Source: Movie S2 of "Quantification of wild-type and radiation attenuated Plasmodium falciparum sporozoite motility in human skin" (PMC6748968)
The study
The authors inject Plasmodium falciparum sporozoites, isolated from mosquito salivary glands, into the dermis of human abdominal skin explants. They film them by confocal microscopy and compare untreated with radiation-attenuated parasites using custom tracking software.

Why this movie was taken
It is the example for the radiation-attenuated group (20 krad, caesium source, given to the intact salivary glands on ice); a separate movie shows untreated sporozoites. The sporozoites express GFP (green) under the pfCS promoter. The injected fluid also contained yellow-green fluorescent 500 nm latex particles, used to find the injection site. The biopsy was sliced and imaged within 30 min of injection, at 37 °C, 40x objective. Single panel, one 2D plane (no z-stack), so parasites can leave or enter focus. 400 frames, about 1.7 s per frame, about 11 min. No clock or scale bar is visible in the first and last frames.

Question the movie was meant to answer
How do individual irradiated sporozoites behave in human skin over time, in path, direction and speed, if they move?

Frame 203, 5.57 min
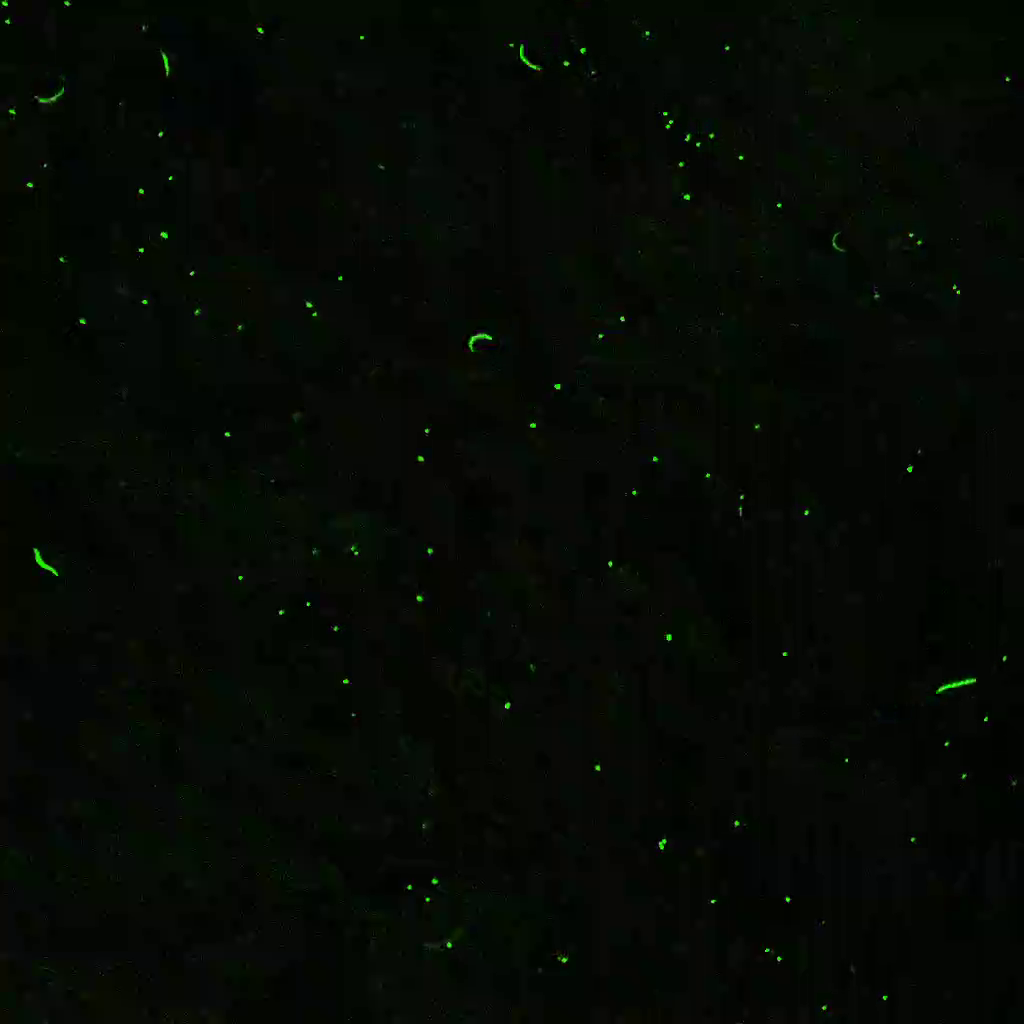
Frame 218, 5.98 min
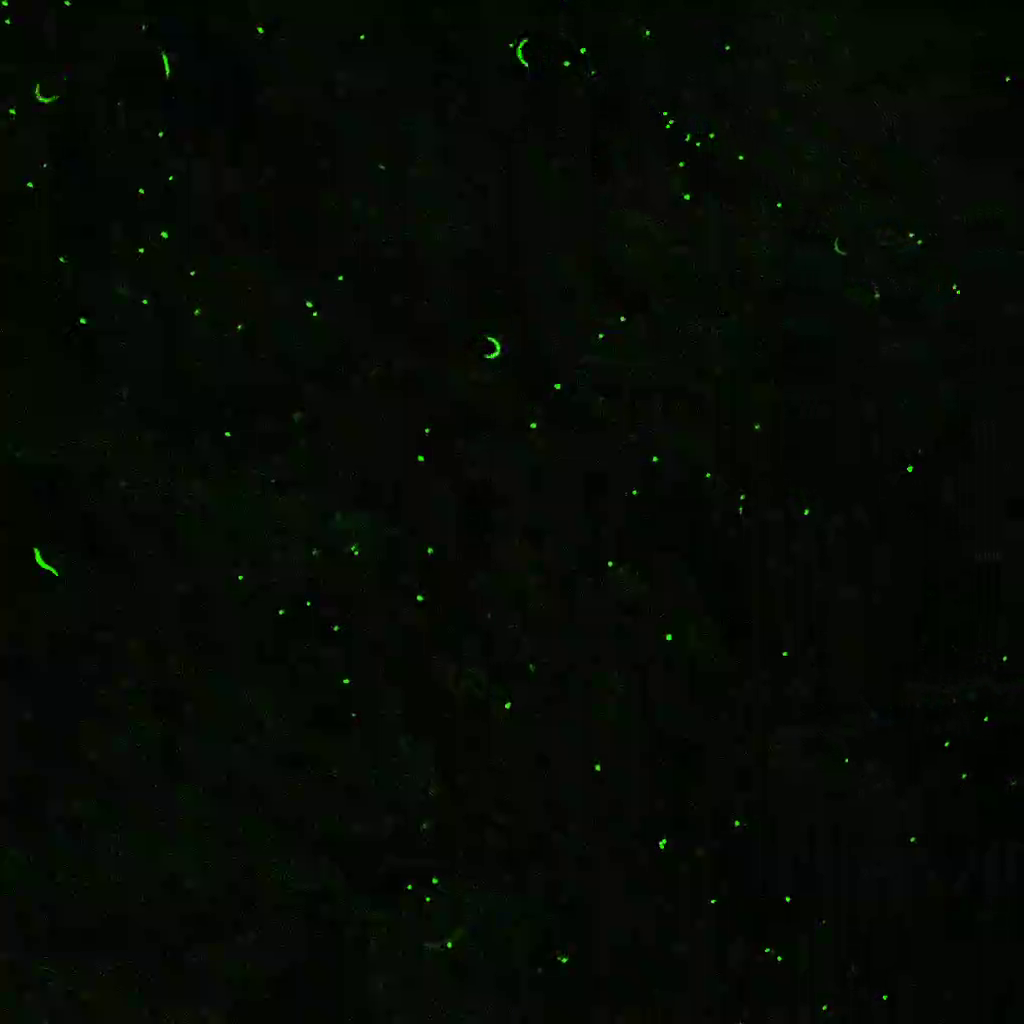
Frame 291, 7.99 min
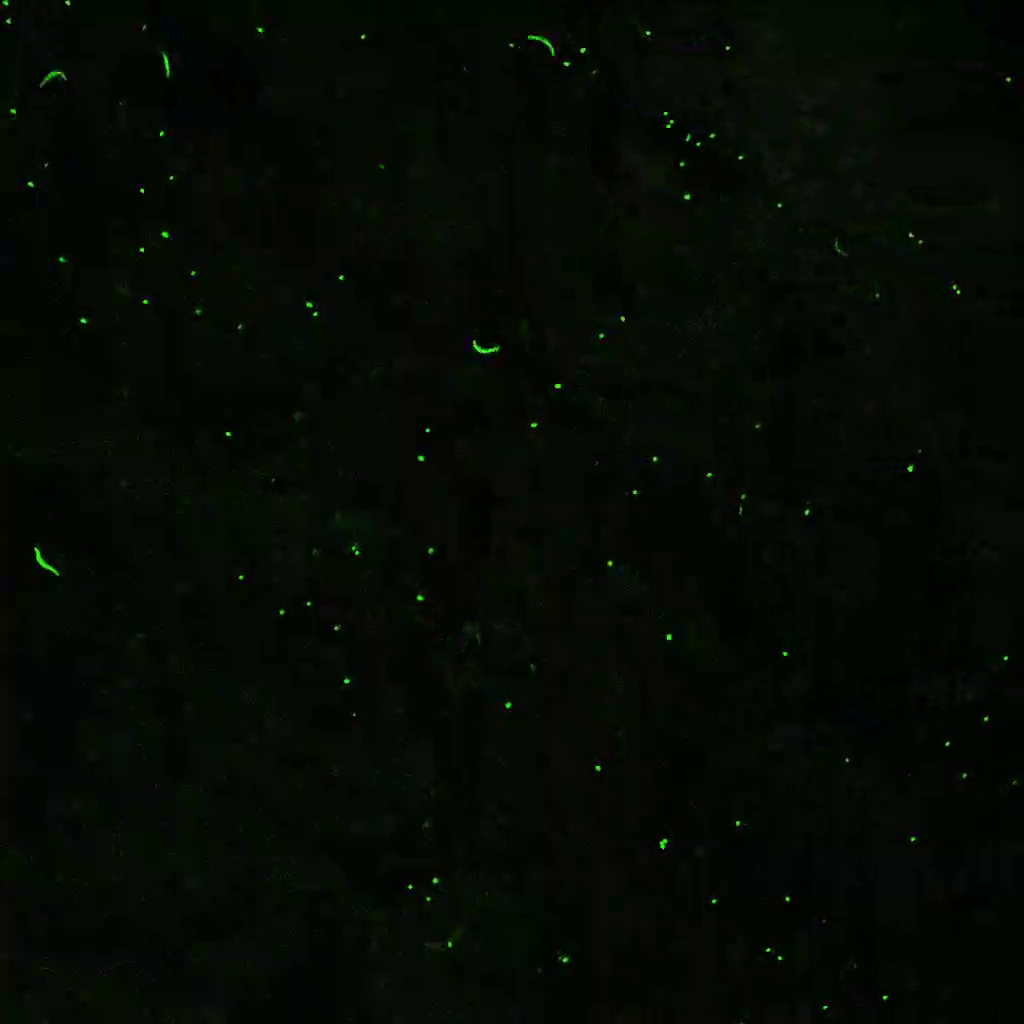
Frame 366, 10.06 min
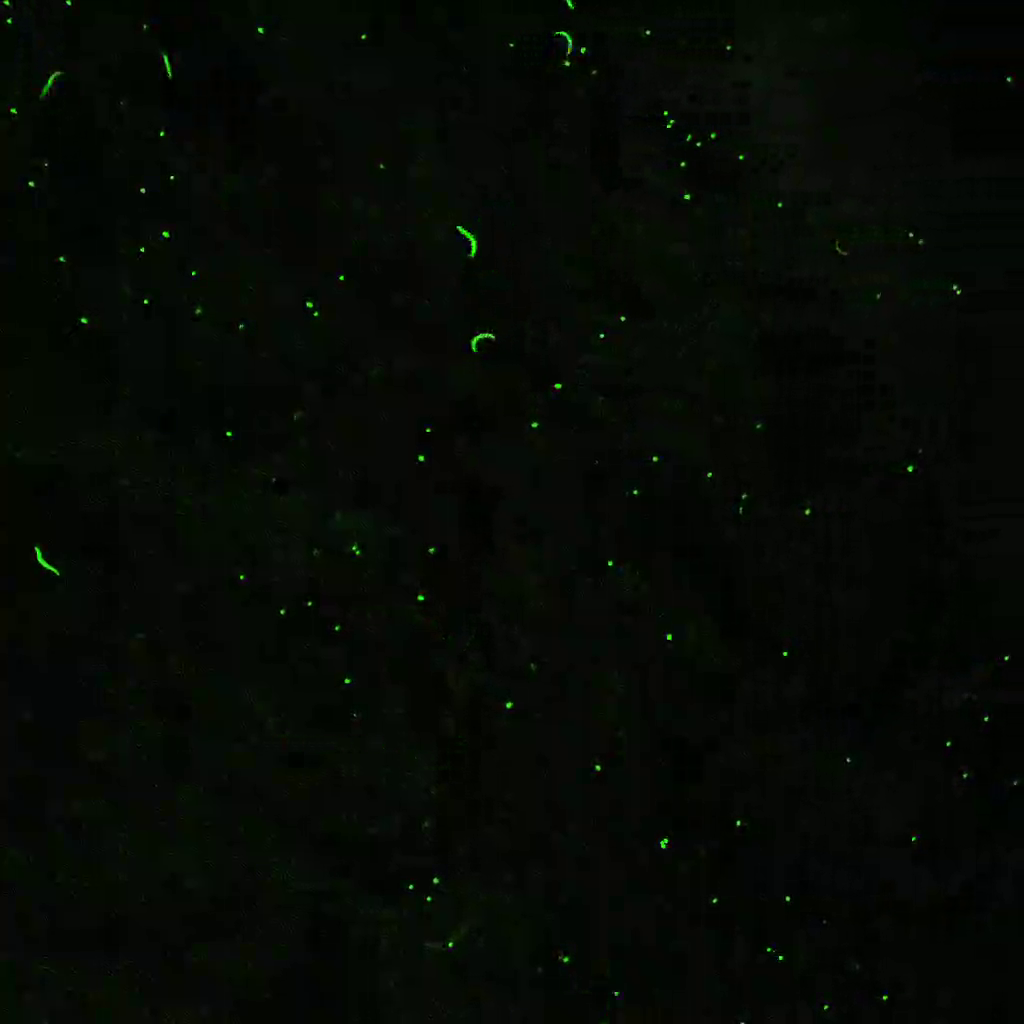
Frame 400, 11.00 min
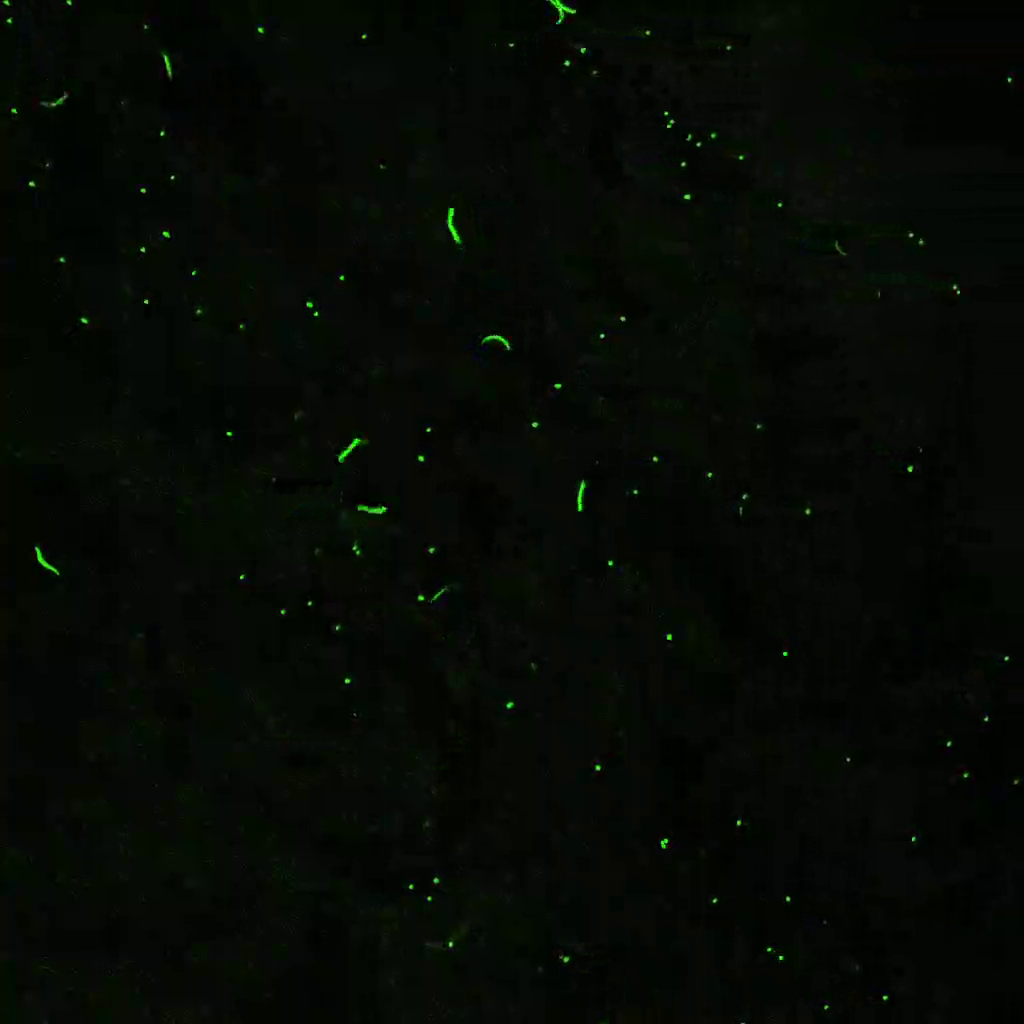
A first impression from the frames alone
A long-stable circler tightens, migrates toward a neighbouring circler and ends up overlapping it. Seen: this sporozoite holds one orbit until about 8.2 min. From about 8.5 min its crescent looks smaller and tighter, and its orbit steps toward the edge circler. After 10 min it leaves that site, loops beside the edge parasite, and overlaps it at 10.67-11.00 min. The edge circler also seems to show more of itself inside the field late on, so the two orbits may be converging. Inference: a tighter bend before escape suggests the cell tilted, or its confinement or grip changed, before it broke out. Shared matrix, trail material shed by gliding cells, or plain chance could explain the convergence. This is one event, with one partner mostly outside the field.

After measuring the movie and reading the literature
Circling malaria parasite shifts orbit, crosses neighbour
One irradiated malaria parasite that had circled the same spot in human skin for about five minutes slowed, drifted sideways onto a fixed fluorescent bead, then moved about 10 micrometres up and crossed a neighbouring circling parasite, with no sign that the neighbour moved toward it.

One irradiated P. falciparum sporozoite (A), of three circlers that could be followed, left its site in this movie. The claim that it converged on its neighbour is not supported. The tests that would settle cause (depth, collagen, trail stain, more exits) cannot be run on these data, and a test of beads as obstacles came out against that idea.

What is seen. A circles clockwise on screen. For 17 laps, about five minutes, its centre is fixed within a few pixels, with a period near 17 s. From about frame 180 the laps lengthen, a clear trend (rho 0.77). Over frames 301-350 the orbit slides sideways, then A goes up, loops tightly next to the edge circler E at frames 376-388, and overlaps it in projection from 394. Field drift is at most 3 px. The other two circlers, C and L, stayed.

What was wrong in the first reading. A does not tighten before leaving; its fitted radius is flat or slightly larger and falls only after it has moved. E does not come to meet A: it wandered throughout, and its late arc lies further from A than at frame 152.

What the stills hid. At frames 332-336 A's leading end reaches a fixed bead, stalls, straightens and slips past. This suggests deflection, known for pillar arrays in a rodent species. But the drift began before the contact, A passed the same bead a lap later without stalling, and A stalled twice elsewhere. Free gliders were no slower beside beads (20% against 21% slow steps), although only one encounter was found. So the bead is a possible local influence, not an established cause.

Does slowing foretell exit? Only A slowed significantly, and only A left. Yet C's last laps were also long, and L had one very long lap, with no exit. With one exit this stays a suggestion.

Did the two cells find each other? The first drift hardly shortened the distance to E (73 to 67 px). Simple random models give a meeting in about 0-17% of cases depending on settings. That is low, but the event was picked because they met. Trail or matrix guidance is untested.

The paper reports persistent circling and appears to plot this cell as a circling blob in Fig. 3A, but in the text and figures I read it does not report the slowing, the move or the crossing. No other movie had a stable circler for comparison.

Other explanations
1. Mutual attraction or convergence (about 8%). For: A ends beside and then over E; chance odds are only about 0-17%. Against: in the only pair (1 of 1), E did not shift toward A and A's first drift barely shortened the distance.
2. Trail following or shared matrix track (about 15%). For: gliding sporozoites are known to shed CSP trails (reference title in the review). Against: nothing in this movie shows a trail or fibre; A makes its own tight loop beside E for about 12 frames instead of following E's path. Untested, no marker.
3. Tilt or tighter bend before escape (about 5%). Against: radius does not fall before the move. Projected area falls gradually from 138 to 117 px between the first and last 100 frames, so slow focus change or dimming remains possible.
4. Image artefact: drift, splice or identity swap (about 2%). Against: checks.
5. Remaining or unknown causes, about 5%.
Separate claim, contact arrest of the two cells: E is almost still from about frame 386 and A at 398-400, but E also lingered near frames 232-239, 333-342 and 358-362 without A touching it, so this is not contact-specific.

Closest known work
PMC3116815 (opened by keyword), nearest: P. berghei sporozoites in mouse skin and pillar arrays change between circling, meandering and linear motion, and obstacles divert them from circular paths. Same: circling is left for another path. Differs: rodent species, 10 µm pillars, unirradiated, population fractions rather than one orbit followed lap by lap.
PMC12606807 (opened by keyword): review; mechanisms of motility-mode transitions are poorly understood; wider pillar spacing favours circling.
PMC6748968 (source, opened): persistent circling of irradiated P. falciparum.
Search results only, not opened: PMC10205706, PMC4594146, PMC8033522.
Left as new: one lap-by-lap record of a circler slowing before it relocates. No retrieved paper shows two orbiting sporozoites converging, but searches were few and limited to open papers; a report on collective sporozoite migration that I recall was not retrieved.

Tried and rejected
Rejected by measurement: tightening before escape; E moving toward A; stage drift or duplicate frames; relocation as a common trait (2 of 3 stay); contact-specific arrest. Weakened by measurement: beads as general obstacles. The free-glider test gave 10 near-bead steps from 1 encounter against 537 other steps, with no extra slowing. An earlier by-eye impression that this same glider paused at the bead cluster is withdrawn: measured speed was 5.3 px/frame before and 4.9 during, with two slow steps. Limits: R gave no usable laps; single-frame circle fits swing 9-25 px with phase, so only medians were used; A and E could not be separated automatically after frame 392; E is cut by the field edge; chance models are simple and post hoc.

